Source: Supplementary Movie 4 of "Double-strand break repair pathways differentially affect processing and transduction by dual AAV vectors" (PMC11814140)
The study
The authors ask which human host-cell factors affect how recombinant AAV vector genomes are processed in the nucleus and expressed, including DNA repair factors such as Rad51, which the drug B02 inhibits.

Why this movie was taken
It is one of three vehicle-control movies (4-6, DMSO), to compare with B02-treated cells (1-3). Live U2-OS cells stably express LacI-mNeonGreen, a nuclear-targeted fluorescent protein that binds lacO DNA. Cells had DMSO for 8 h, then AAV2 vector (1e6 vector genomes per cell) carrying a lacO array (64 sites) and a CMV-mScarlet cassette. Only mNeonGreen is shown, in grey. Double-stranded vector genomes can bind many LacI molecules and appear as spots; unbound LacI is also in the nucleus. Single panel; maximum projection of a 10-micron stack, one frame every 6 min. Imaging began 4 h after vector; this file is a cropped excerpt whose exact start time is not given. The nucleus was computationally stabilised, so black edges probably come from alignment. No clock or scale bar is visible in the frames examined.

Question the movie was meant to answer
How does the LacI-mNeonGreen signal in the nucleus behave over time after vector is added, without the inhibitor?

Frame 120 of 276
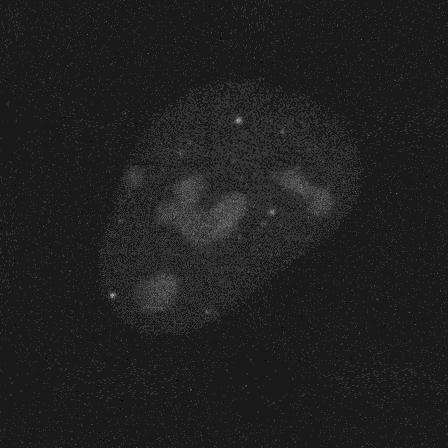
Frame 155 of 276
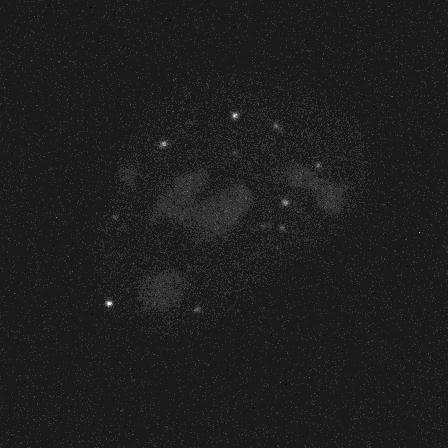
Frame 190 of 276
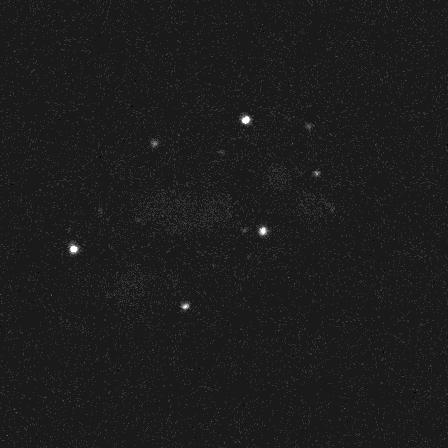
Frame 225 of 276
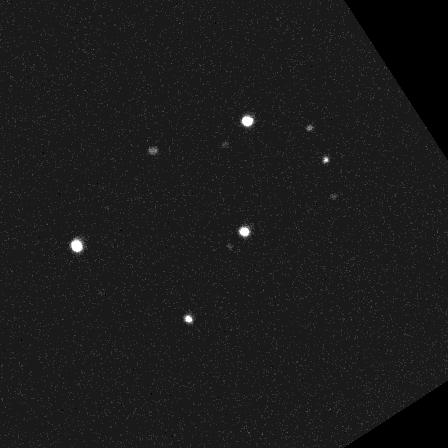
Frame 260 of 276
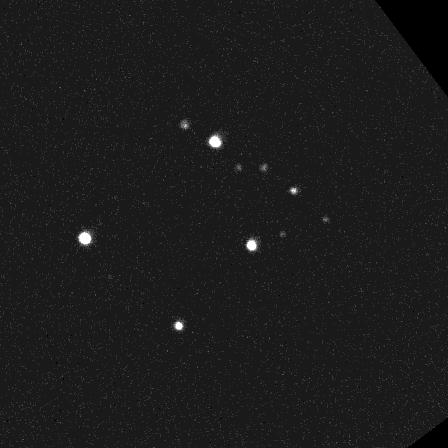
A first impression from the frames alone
Four well-separated vector sites enter rapid growth in the same window of about 2-3 h, as if by a nucleus-wide switch. In the frames, these arrays became visible at different times and changed slowly or fluctuated for many hours. Between about frames 173 and 197 all four brighten steeply, and most have saturated centres by 205. The envelope and narrow-end spots make their main jump together between 181 and 189. Most other arrays change far less. Independent encounters between genomes would not be expected to give this timing at distant sites. Inference: the cell may have entered a permissive state, such as S or G2 phase or a damage response supplying polymerases and recombination factors, which copies or joins already competent genomes. Only part of the brightening can be a display or focus effect, because neighbouring arrays do not brighten to the same degree.

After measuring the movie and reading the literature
Four spots brighten in overlapping hours, no switch shown
The four brightest vector-DNA spots in this one nucleus do grow about three- to eight-fold in overlapping hours, but their starts are staggered, the dimmer spots do not join, and their overlap is not clearly more than chance, so a nucleus-wide growth switch is not shown here.

The test the claim most needs came out against it. If a nucleus-wide switch acted, growth at separate sites should coincide more than when each trace is shifted at random in time. In Movie 4 it does not: p=0.20 for eight sites and p=0.12 for the four named ones. Only a score restricted to the reader's own sites and window stands out, and that is circular.

What is seen is real growth. All four named spots steepen at frames 173-197, gaining 7.6-, 3.4-, 3.4- and 2.9-fold, with constant background. Onsets are staggered from about 161 to 187, with the envelope onset poorly fixed. The narrow-end spot goes on growing to about 250, the V site is merging two spots, and the joint jump at 181-189 belongs to the envelope spot alone. Dim sites barely take part. Clipping makes every bright plateau uncertain.

The same test does find collective growth in other cells: Movie 6 (control), 11 of 11 sites, p<0.0002; Movie 3 (B02), 10 of 10, p=0.0016; Movie 5 weakly (p=0.03), perhaps through focus; Movies 1 and 2 not. That is clear in 2 of 6 cells.

I also asked whether exhaustion of free LacI explains the common stop. Diffuse label is lost in all six cells, and in Movie 6 every unclipped site (9 of 9) stops as it runs out, better than at any of 27 placebo times. But in Movie 4 only 2 of 5 unclipped sites slow, in Movie 5 only 1 of 8, and overall 16 of 34 keep growing after exhaustion. Label supply is therefore a good candidate in Movie 6 and unproven in Movie 4. That label moves from pool to spots is inference; projections and clipping prevent a balance.

My preferred reading for Movie 4 is overlapping, staggered growth of a few bright arrays, chosen because they ended bright (about 50%). A switch stays possible (about 20%); no cell-cycle or damage marker was imaged.

The paper reports that foci fuse, grow and brighten, but no per-spot timing in the text passages, Figs 3, 4, 6, Supplementary Fig. 4 or supplement text examined. The nearest opened study outside it reports constant focus intensity with self-complementary vector. Older LacI/lacO AAV papers were known only through a review.

Verdict: brightening confirmed, synchrony not shown, switch not supported in this movie.

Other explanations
A) Shared, limiting LacI pool gives a common stop: about 25% as the main cause in Movie 4. For: diffuse label is lost in 6 of 6 cells; in Movie 4 it is at 5% by frame 193 and three of the four spots stop at 194-200. Growth slows after the 5% point at unclipped sites in 9/9 (Movie 6), 6/6 (Movie 1), 4/4 (Movie 2) and 2/2 (Movie 3). In Movie 6 the real time beats all 27 placebo times, diffuse loss mirrors clipped spot gain (r=-0.99, differences r=-0.67), and a neighbour nucleus seen at 122-128 is still diffuse. Against: it fails at unclipped sites in Movie 4 (2 of 5 slow; 15 of 31 placebo times as good or better) and Movie 5 (1 of 8; 24 of 38). Across six movies 16 of 34 unclipped sites still grow after exhaustion, and the clipped spot sum goes on rising in Movies 1-4, so exhaustion is not a general stop. Fitted growth ends precede it in Movies 2 and 3. Movie 4's pool declines from about frame 40, long before the burst. Placebo ranks elsewhere: 4/38, 3/31, 3/30.
B) Nucleus-wide permissive state: about 20% in Movie 4. For: Movie 6, 11 of 11 sites grow at least x1.7 in 14 frames; Movie 3, 10 of 10 above x1.3. Against: Movie 4 tests; no marker. One S-phase duplication cannot give x3-x8 (inference). Authors report no obvious S-phase difference in foci number.
C) Focus/deformation: explains the dip at 180-182 and maybe Movie 5's joint rise and fall; under 5% for the sustained rise.
D) Gain step: excluded by constant background. Fading haze adds only a visual impression; intensities are background-subtracted.

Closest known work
Nearest opened: the source, PMC11814140 (passages): foci fuse and grow; no timing between sites.
PMC12178803 (passages opened): tagged self-complementary AAV2 genomes live in U2-OS; focus intensity does not increase with time. Same kind of assay; differs in vector, tag and absence of growth.
PMC12785796 (passages opened): S-phase progression needed for high rAAV2 expression; tracks capsids at 4-12 h, not lacO genomes.
PMC10222864 (review passages opened): describes earlier LacI/lacO AAV imaging (Fraefel and colleagues; Cervelli et al. 2008). Those primary papers were not opened and could contain similar growth traces.
PMC6765135 (abstract only): LacI-lacO apparent affinity in living yeast is weaker than in vitro.
Left as new: only the collective growth measured in Movies 6 and 3, with label loss in 6 of 6 cells; not the Movie 4 claim.

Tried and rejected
Earlier draft favoured label exhaustion as the reason for the common stop (about 60%); the before/after test at unclipped sites failed in Movies 4 and 5, so this was lowered. First tracker lost saturated spots; redone and stitched. A 'V-satellite' trace switched to the bright V spot and was dropped. Two onset fits gave nonsense folds for sparse tracks (Movie 2 site 7, Movie 3 site 0). The clipped spot sum early in Movies 1-5 counts nucleolar bodies, so only late values, and Movie 6, were used. A common peak of dim sites at frame 123 in Movie 4 (p=0.01) is near the detection limit, was picked after the fact and is outside the claimed window. Frame-to-frame differences and background showed no duplicated frame and no gain step.

